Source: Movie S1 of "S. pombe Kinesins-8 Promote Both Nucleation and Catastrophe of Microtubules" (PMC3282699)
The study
The authors purify the S. pombe kinesin-8 motors Klp5 and Klp6 from bacteria and test how they act on microtubules and free tubulin in vitro. They also film microtubules in living S. pombe cells with or without each motor.

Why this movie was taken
It is a microtubule sliding assay, with purified proteins and no cells. The motor is Klp5; the text links the movie to a tail-less, GST-tagged construct (Klp5 436 GST). In the described method, motors are held on an antibody-coated coverslip and microtubules are added with ATP. The motor itself is not labelled. Red shows rhodamine-tagged, taxol-stabilised pig brain microtubules, imaged by fluorescence at 25°C. Each polarity-marked microtubule has a more intensely stained seed at its minus end. Single panel; the caption gives 1 frame per 40 s, and the printed clock runs from 0 to 7120 sec. The file has 180 frames, but only about 38 appear distinct. Pixel size 0.130 µm (field about 33 µm wide); the white scale bar's length is not stated.

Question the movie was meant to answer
Do microtubules move on a Klp5-coated surface, and if so, which end leads?

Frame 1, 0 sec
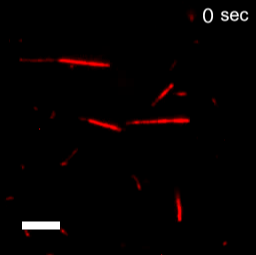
Klp5 is a kinesin-8, a motor that converts ATP hydrolysis into force on the microtubule lattice. Here the tail-less motor, probably paired through its GST tag, is held by antibody on the glass, so any stepping should push the filament instead of carrying the motor along it. The motors are unlabelled, and their action can be read only from the rhodamine microtubules. Tubulin dimers all point the same way in the lattice, giving each filament a plus and a minus end, and the intense seed marks the minus end. A plus-end-directed motor would therefore drive filaments seed first, while a minus-end-directed one would drive them dim end first. Some kinesins-8 from other organisms also shorten microtubules; taxol should oppose that, though both length and position are worth following.

At time zero the microtubules lie extended in the focal plane, consistent with capture by surface motors, although one frame cannot separate active binding from passive sticking. The longest filament has a bright seed and a long dim plus-end extension, making its polarity clear. Several others carry shorter dim segments, and their varied orientations will help distinguish motor-driven gliding from stage drift or flow. Small fragments offer little polarity information. Movement cannot yet be judged.

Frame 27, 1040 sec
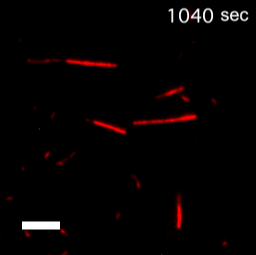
Surface-held Klp5 is now moving microtubules, and the seed leads, as expected if the motor steps toward plus ends and pushes the lattice backward beneath it. The longest filament advances about 0.9 µm with its bright minus end in front and its dim plus-end extension trailing. Three other polarity-marked filaments also travel seed first, one of them nearly at right angles to it, while a small dim-tailed one creeps roughly the opposite way. Several fragments stay put, so neither stage drift nor flow explains this.

The speed is roughly 1 nm/s, far below conventional kinesin's usual hundreds of nm/s. Slow stepping or drag from inactive motors could each contribute. Most displacement comes after about 360 sec, though repeated frames make pauses unreliable.

Late on, one short filament pivots sharply, probably because few motors hold it. The longest filament keeps its length, so it shows no detectable depolymerization despite motor activity; taxol may be masking any.

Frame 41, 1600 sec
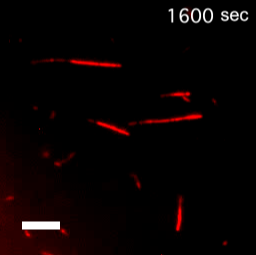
Klp5 keeps pushing minus ends forward at the same slow pace, so gliding is sustained. The longest filament moves about 0.5 µm seed first, near 1 nm/s, its dim plus-end extension following with no clear shortening. The filament below and to its right covers about 0.7 µm, while the one nearly at right angles manages only about 0.3 µm, perhaps because the balance of active and inactive motors beneath each differs. The small dim-tailed filament still creeps the opposite way, and several fragments remain fixed.

The short filament that pivoted earlier swings again as it advances, bringing its seed against a stationary fragment, which fits loose tethering by few motors. Two tiny fragments disappear and another blurs, probably through release from the surface.

A dim segment now shows behind the faster filament, whose brighter body keeps its length. It is probably an existing plus-end stretch settling into focus or a landed fragment; growth is unlikely unless free tubulin was added.

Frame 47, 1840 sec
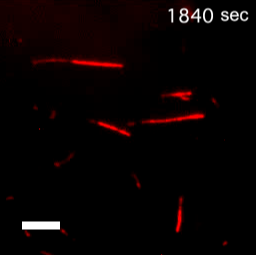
Klp5 keeps driving microtubules minus end first at an unchanged pace. The longest filament and the one below and to its right each advance about 0.25–0.3 µm, still close to 1 nm/s. The filament at right angles again lags at roughly half that, so the difference between filaments persists, as expected if the mix of working and stuck motors beneath each one sets its speed. The small dim-tailed filament barely moves. The intermediate frames repeat the earlier image, so the pacing within this interval is unknown.

The dim segment behind the faster filament stays put while that filament glides away and the gap widens. This favors a separate or broken-off piece, rather than an attached plus-end stretch as I suggested earlier.

The fragment touched by the short filament's seed now lies more nearly parallel to it, perhaps pushed around a single attachment. The blurred fragment is gone, probably released. The longest filament still shows no clear plus-end shortening.

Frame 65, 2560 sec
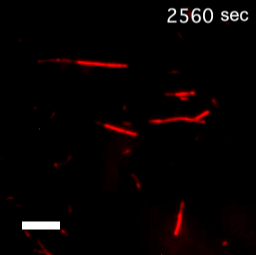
Klp5 keeps sliding microtubules at about 1 nm/s: the longest filament moves another 0.6–0.7 µm seed first, its dim plus-end extension keeping its length within error. A shorter polarity-marked filament below it covers about 0.85 µm, also seed first.

The filament ahead of the separate dim piece forks between the images at 2240 and 2400 sec, so two microtubules had been running side by side. Its bright front goes with one arm and stays bright there, while the other arm is uniformly dim. The bright front is therefore probably one microtubule's seed, not mere overlap; protofilament splaying is less likely, because both arms look like ordinary microtubules. The rear advances about 1 µm while the shared stretch arches, as if motors push from behind against a held front, a mild buckling.

A further microtubule enters across the lower edge of the field from 2000 sec and swings widely, so its front is still loosely held. The short filament slides past its nearly parallel neighbor, which hardly moves. Several new fragments appear, probably landing from solution, so motors are still capturing microtubules.

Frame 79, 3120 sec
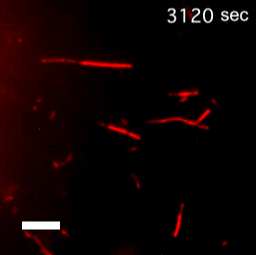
Klp5 continues to glide microtubules seed first at about 1 nm/s, so motor activity shows no sign of running down after 50 minutes. The longest filament advances about 0.5–0.6 µm without detectable plus-end shortening, and the filament nearly at right angles to it again lags, at about 0.2 µm.

The polarity-marked filament below the longest one covers about 0.6 µm, but its leading part turns aside and a dim gap opens within the seed. Uneven pulling by motors may be bending the lattice at a weak or annealed joint; whether it has broken is unclear, since both parts still travel together.

In the forked pair, the dim arm extends and swings outward and the bend sharpens, while the seeded arm's tip gains only about 0.2 µm. The brighter part of the shared rear moves forward by roughly 1 µm, although a dim segment keeps the outermost end in place and may be a fragment lying there. Pushing from behind against a held seed still fits, as does one microtubule sliding along the other. Beside the short filament, its neighbor pivots as the filament glides past, probably around a single attachment.

The microtubule at the lower edge settles on one heading and creeps inward, roughly opposite to the longest one. Its dim end leads, but its rear is out of view, so its polarity cannot be read.

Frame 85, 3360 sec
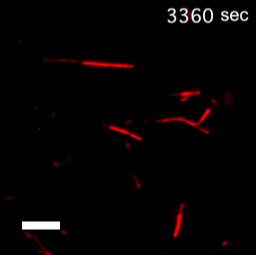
Klp5 is still pushing microtubules minus end first. The longest filament's seed advances about 0.15–0.2 µm, a little under 1 nm/s, and its fainter plus-end extension follows at nearly constant length. The short filament beside its neighbor gains roughly 0.2–0.3 µm, while the one at right angles barely moves. The left-side haze has dropped out, so faded fragments there need not have detached.

In the forked pair, the outermost rear is now well forward and a dim piece stays behind. That piece was probably the dim segment that seemed to hold the rear back, either lying against that end or broken from it. With the seeded arm's tip held almost still, the bend sharpening and the dim arm swinging outward, pushing from behind against a held front remains plausible, although sliding between overlapping filaments is also possible.

Two small fragments near the seed-gapped filament change orientation markedly, probably swiveling on one or a few attachments. That filament's two parts still travel together, favoring a bent joint over complete separation.

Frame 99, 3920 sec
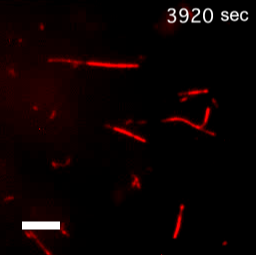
Klp5 keeps pushing microtubules seed first: the longest filament advances about 0.7 µm, roughly 1.2 nm/s, with its dim plus-end extension trailing at nearly constant length. The short filament gains about 1 µm, its faint end behind, and leaves its slow-moving neighbor, confirming they are separate. The filament at right angles again covers only about 0.2 µm. The seed-gapped filament moves about 0.65 µm with both parts together, consistent with a weak joint.

In the forked pair, the rear and dim arm advance about 0.8 µm and the junction nearly as far, while the bright-seeded arm pivots about a nearly fixed tip. The dim arm is therefore probably the front of one microtubule gliding at the usual pace. The seeded microtubule is held near its front, and its base is carried along with the other one. This explains the sharpening bend better than buckling of a single filament.

Below, a new fragment lands beside another and reorients until they cross, probably on few attachments. The returning background haze accounts for some apparent brightening.

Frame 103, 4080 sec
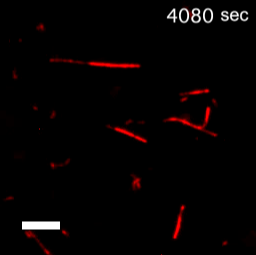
Surface-held Klp5 keeps pushing microtubules minus end first, with no sign of slowing after 68 minutes. The longest filament advances about 0.15–0.2 µm, consistent with the earlier 1 nm/s, and its dim plus-end extension keeps its length at about 5.2 µm. The short filament and the seed-gapped filament each gain roughly 0.15 µm. The gapped filament's two parts still move together. The filament at right angles barely advances, again suggesting more resistance beneath it.

In the forked pair, the rear and dim arm move forward together by about 0.2–0.25 µm while the seeded arm's tip gains less than 0.1 µm. This supports one freely gliding microtubule beside a second one whose seeded front is held.

Small fragments behave differently: the crossed pair rearranges and one at the far left shifts and turns, probably swiveling on few attachments. A faint piece beside the longest filament's extension and another near its seed disappear, perhaps by release, although the background haze also drops out here.

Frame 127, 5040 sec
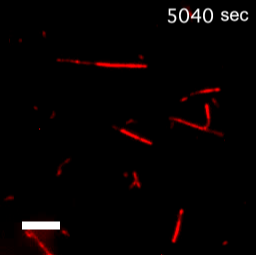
Klp5 keeps gliding microtubules seed first, with no slowdown after 84 minutes. The longest filament advances about 0.9 µm, still near 1 nm/s, and its dim plus-end extension moves equally far, so tail-less Klp5 causes no detectable plus-end loss on taxol lattice. The short filament goes faster, about 1.4 µm, its faint end drawing clear of the nearly fixed neighbor. The gapped filament covers about 0.7 µm with both parts together, and the one at right angles about 0.5 µm, its lag persisting.

In the forked pair, a blurred piece at the rear flexes out of focus, then leaves a straighter rear with a faint fragment beside it. The thickened rear was thus probably a loosely attached fragment. Rear and dim arm advance about 0.75 µm, but the seeded arm's tip also moves about 0.4 µm as its base curves, so it is no longer simply held and is probably being driven too.

The microtubule at the lower edge also glides: a bright speck in it moves about 0.8–1 µm into the field, near 1 nm/s and roughly opposite to the longest filament. One bent fragment swings around its steady end, and another appears beside the longest seed, probably landing from solution.

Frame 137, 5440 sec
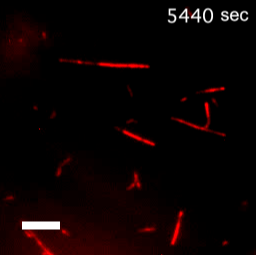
Klp5 still pushes microtubules minus end first after 90 minutes. The longest filament's seed and dim plus-end extension both advance about 0.3 µm, so its length holds. That is about 0.7 nm/s, a slight dip, but too small over this interval to show motor decline. The short filament again goes fastest, about 0.6 µm, leaving its fixed neighbor further behind. The filament at right angles now covers about 0.35 µm, matching the longest, so its earlier lag was not permanent; a stuck motor beneath it may have let go.

In the forked pair, the rear and dim arm slide forward about 0.3 µm while the junction barely moves and the seeded arm's tip moves about 0.2 µm along its own axis. This favors two microtubules, each probably driven separately, over one dragging the other's base. No part of the seeded one shows beyond the junction, so they diverge there; its trailing part probably still lies along the other's brighter rear.

Fragments beside the longest seed, the forked pair's rear and the crossed cluster vanish, probably released. Another appears below the longest filament and then swivels, as if weakly held.

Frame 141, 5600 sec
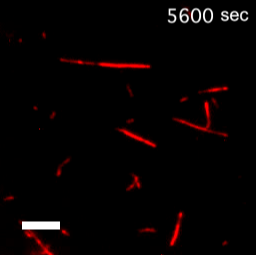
Klp5 keeps gliding microtubules minus end first, again without slowing. The seed of the longest filament advances about 0.15 µm, back near 1 nm/s, so the recent dip was not motor decline, and its plus-end extension keeps its length. The short filament is still fastest, its seed gaining roughly 0.4 µm, while the one at right angles moves about 0.2 µm, still matching the longest. Only the final image is new, so pacing within the interval is unknown.

In the forked pair, the rear and dim arm slide forward about 0.25–0.3 µm, while the seeded arm's tip creeps only about 0.1 µm along its own axis and its base curves less sharply. This again fits two separately driven microtubules that diverge at the junction.

The gapped filament's dim trailing stretch brightens beside the seed, making the bright part longer at the rear while its far tip moves forward. A fragment has probably landed along it, or the tail has settled toward the glass; growth is not needed. In the crossed cluster, the upper tip tilts sideways, as if weakly held. Faint fragments fade with the haze, so release cannot be inferred.

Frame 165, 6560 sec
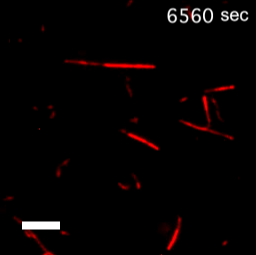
Klp5 still pushes microtubules minus end first, though a little more slowly. Both ends of the longest filament advance about 0.6 µm at a steady 0.7 nm/s, so its plus-end extension keeps its length. The short filament covers about 0.9 µm, well below its earlier pace, while the one at right angles matches the longest. ATP depletion or failing motors could explain this, but the forked pair does not clearly slow.

In that pair, the rear and dim arm glide forward 0.8–0.9 µm. The seeded microtubule now moves about 0.8 µm along its own axis, bright end leading and dim base trailing, strongly supporting two independently driven microtubules. More of its dim base emerges at a junction that stays in place, so its trailing part is probably sliding out from beside the other one.

The microtubule from the lower edge, its front clear of the scale bar by 5600 sec, advances about 0.8 µm roughly opposite to the longest one. Its front is dim and its rear out of view, so it cannot report polarity.

The gapped filament's bright rear drops away by 6000 sec beside a blurred patch, but its overall length holds, so a loosely attached fragment probably lay there and released. In the crossed cluster, one fragment swivels and separates. Below the short filament, a faint piece present by 5840 sec swings round and comes to lie end-on to a fixed fragment by 6160 sec, so capture continues.

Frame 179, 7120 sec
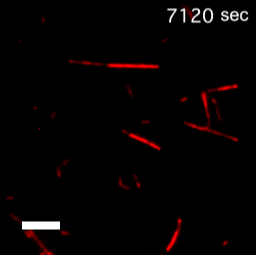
Klp5 still drives microtubules minus end first at the end of the recording. The longest filament moves about 0.5 µm at both ends, back to roughly 0.9 nm/s, so the recent slowdown was probably not ATP depletion or failing motors. Its plus-end extension is still about 5.2 µm, as at the start. Across nearly two hours it has glided about 6.4 µm seed first, as expected for slow plus-end-directed stepping, with no detectable depolymerization of taxol lattice.

In the forked pair, both ends of the dim microtubule advance about 0.6 µm, while the seeded one travels about 0.4 µm along its own axis, again fitting independent propulsion. The short filament gains about 0.5 µm. The gapped filament and the one at right angles manage only about 0.2 µm, so local motor resistance still varies. The microtubule from the lower edge moves about 0.5 µm, still roughly opposite to the longest one, which again argues against drift.

The fragment above the gapped filament turns and shifts, while a bent one curls further, probably on few attachments. Another appears angled off the longest plus-end extension and then disappears, consistent with brief capture and release.

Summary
Tail-less Klp5, held on the glass by antibody, gripped taxol-stabilized microtubules and used ATP-driven stepping to slide them. Because the motor cannot travel, stepping toward the plus end pushes the lattice backward, so the minus-end seed goes first. Movement was evident by 1040 sec and continued to 7120 sec. The longest filament glided about 6.4 µm, near 0.9 nm/s, with no sustained slowdown, so the motors stayed active for almost two hours. Rates differed between filaments and over time, probably because working and stuck motors were unevenly distributed beneath them. The filament at right angles kept pace with the longest until 1040 sec, lagged until about 5040 sec, matched it again until 6560 sec, then lagged once more. Fragments swiveled, landed and vanished, as expected for attachment by few motors. Between 2240 and 2400 sec one apparent filament forked into two microtubules, one carrying a bright seed at its front, which later moved independently. Another microtubule entered across the lower edge and glided inward. The longest filament's plus-end extension stayed at about 5.2 µm, so no depolymerization was detectable, though taxol could hide it.

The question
Yes: microtubules move on the Klp5 surface, and the minus end leads. The movie answers this clearly. Between 0 and 7120 sec, the longest filament advances seed first with its dim plus-end extension trailing; 1840, 3920 and 5440 sec show the steps between. The short, gapped and right-angle filaments also go seed first, as does the seeded member of the forked pair. They travel in different directions while several fragments stay fixed, ruling out drift or flow. This means the motor steps toward plus ends. One caveat is the microtubule from the lower edge, which moves with a dim end in front; its rear is out of view, so its polarity is unknown and it neither supports nor contradicts this. The evidence comes from a handful of marked filaments, and the movie has no motor-free or ATP-free control. In the companion Klp6 movie filaments also go seed first, at roughly 25 nm/s by its own printed clock (which disagrees with its caption's interval), so Klp5 appears much slower here. The movie tests only the tail-less Klp5 construct, not the full-length protein.

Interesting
1. The forked pair moved as one before splitting by 2400 sec. The bright front stayed with one arm, so it was probably that microtubule's seed. Its trailing part probably still ran along the other's rear, because that stretch was about twice as bright as the front beyond the junction and the boundary stayed at the junction while both microtubules moved. Paired motor heads may have bundled them, or they may simply have landed together. That they were two filaments is fairly sure; bundling is a guess. Two differently labelled microtubule populations mixed with soluble Klp5 would test it.

2. Several small fragments stayed fixed throughout, while longer filaments glided. Short lattices may meet too few working motors to overcome an inactive one. The contrast is clear; the cause is uncertain. Varying motor density and adding no-ATP controls, then plotting speed against length, would help.

3. By 6160 sec, a nearly stationary fragment below the short filament had gained a dim extension absent at 5600 sec. A faint piece lay separately nearby at 5840 sec, then swung round until it lay end-on to the fragment, so landing explains the extension better than growth from residual tubulin. Whether the two merely touch or have annealed is unknown. Two-color microtubules and a gentle wash could show whether they are joined.

